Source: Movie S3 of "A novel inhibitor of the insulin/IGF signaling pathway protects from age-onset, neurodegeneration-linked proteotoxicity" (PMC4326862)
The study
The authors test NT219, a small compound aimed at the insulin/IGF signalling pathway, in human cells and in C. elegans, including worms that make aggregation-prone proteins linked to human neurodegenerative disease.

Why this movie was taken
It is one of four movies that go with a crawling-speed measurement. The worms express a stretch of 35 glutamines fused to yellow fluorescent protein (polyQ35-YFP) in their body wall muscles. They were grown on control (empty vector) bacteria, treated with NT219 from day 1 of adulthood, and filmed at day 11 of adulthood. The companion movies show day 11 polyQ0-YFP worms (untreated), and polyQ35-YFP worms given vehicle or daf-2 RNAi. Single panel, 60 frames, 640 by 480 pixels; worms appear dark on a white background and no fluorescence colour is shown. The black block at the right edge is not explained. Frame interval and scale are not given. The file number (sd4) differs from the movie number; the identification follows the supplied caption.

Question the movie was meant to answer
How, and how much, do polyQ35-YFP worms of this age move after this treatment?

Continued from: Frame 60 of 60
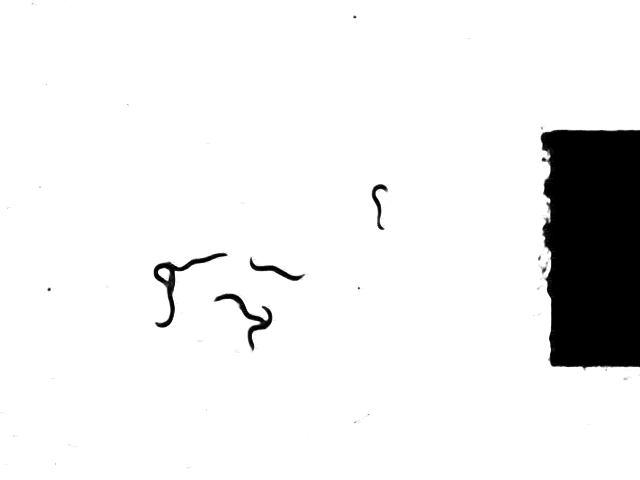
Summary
Crawling in *C. elegans* depends on motor neurons that alternate contraction between opposing strips of body wall muscle, and in other work polyQ35 aggregation weakens it. The frame interval is unknown, so times are frame numbers.

Seven siblings divided early into three runners and four that gained little ground. All three runners switched their leading end early (between frames 4 and 13), one through an omega-like turn (about 7-10), and relayed bends along the body with little slip. That worm slid along the motionless middle worm (15-31), then stalled, slid back and forth and finally looped against the straighter worm (31-60). The other two runners met and paused (24-27), slid past each other (28-35), then separated. The lowest worm crept about a third of a body length over the first 30 frames, then from about 42 crawled in bouts and switched direction three times (43-54), which suggests intermittent drive rather than lost contractility. The straighter and uppermost cluster worms bent locally but travelled little. The middle worm never moved by itself; it lay very slightly straighter after the runner slid off it (mostly 27-30), probably a passive drag.

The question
The movie partly answers it. How they move is clear: some treated day 11 worms sustain travelling waves (frames 10-15, 31-39), reversals (4-13, 43-54) and deep turns (7-10, 60), while others mostly flex in place.

How much is only relative. Comparing frames 1 and 60, the three runners were displaced by about 2.7 to 3.3 body lengths, assuming the two that overlapped near frame 31 kept their courses, as their tips indicate. The lowest worm moved about two thirds of one, and the other three almost none. Without scale or frame interval I cannot give a speed.

The companions suggest a difference. With vehicle, only one of seven polyQ35 worms travels, two flex one end, and four hardly move. With daf-2 RNAi most travel; among polyQ0 worms only two or three change place. If all four movies share a frame interval, the worm area falling on new ground per frame is about 15% here, 3% with vehicle, 21% with daf-2 RNAi and 11% for polyQ0. This fits preserved movement after NT219, but each movie shows about seven worms, and polyQ0 worms without the aggregating protein were no more active, so it needs more animals and plates.

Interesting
First, the lowest worm changed from slow creeping and flexing to crawling both ways at about frame 42. Some slowness may therefore reflect low drive, not muscle damage. I am moderately confident. Longer tracking with a touch or light stimulus, optogenetic muscle activation and aggregate counts in the same worms would separate these.

Second, the middle worm gave no visible active response to prolonged contact (16-30) or later contact (53-60). It could be dead, paralysed or insensitive to touch. I am confident that it did not respond, but not why. Prodding and checking pharyngeal pumping would tell; if it is dead, including it would bias mean speed.

Third, runners often followed neighbours' contours, and contact sometimes coincided with pauses (24-27, 31-35). One retreat began before any visible contact (22), so touch does not explain every switch. Surface-film adhesion, touch sensing or chance remain possible, and my confidence is low. Comparing isolated with grouped worms, and mec-4 touch mutants with controls, would test it, including whether crowding alters measured speed.

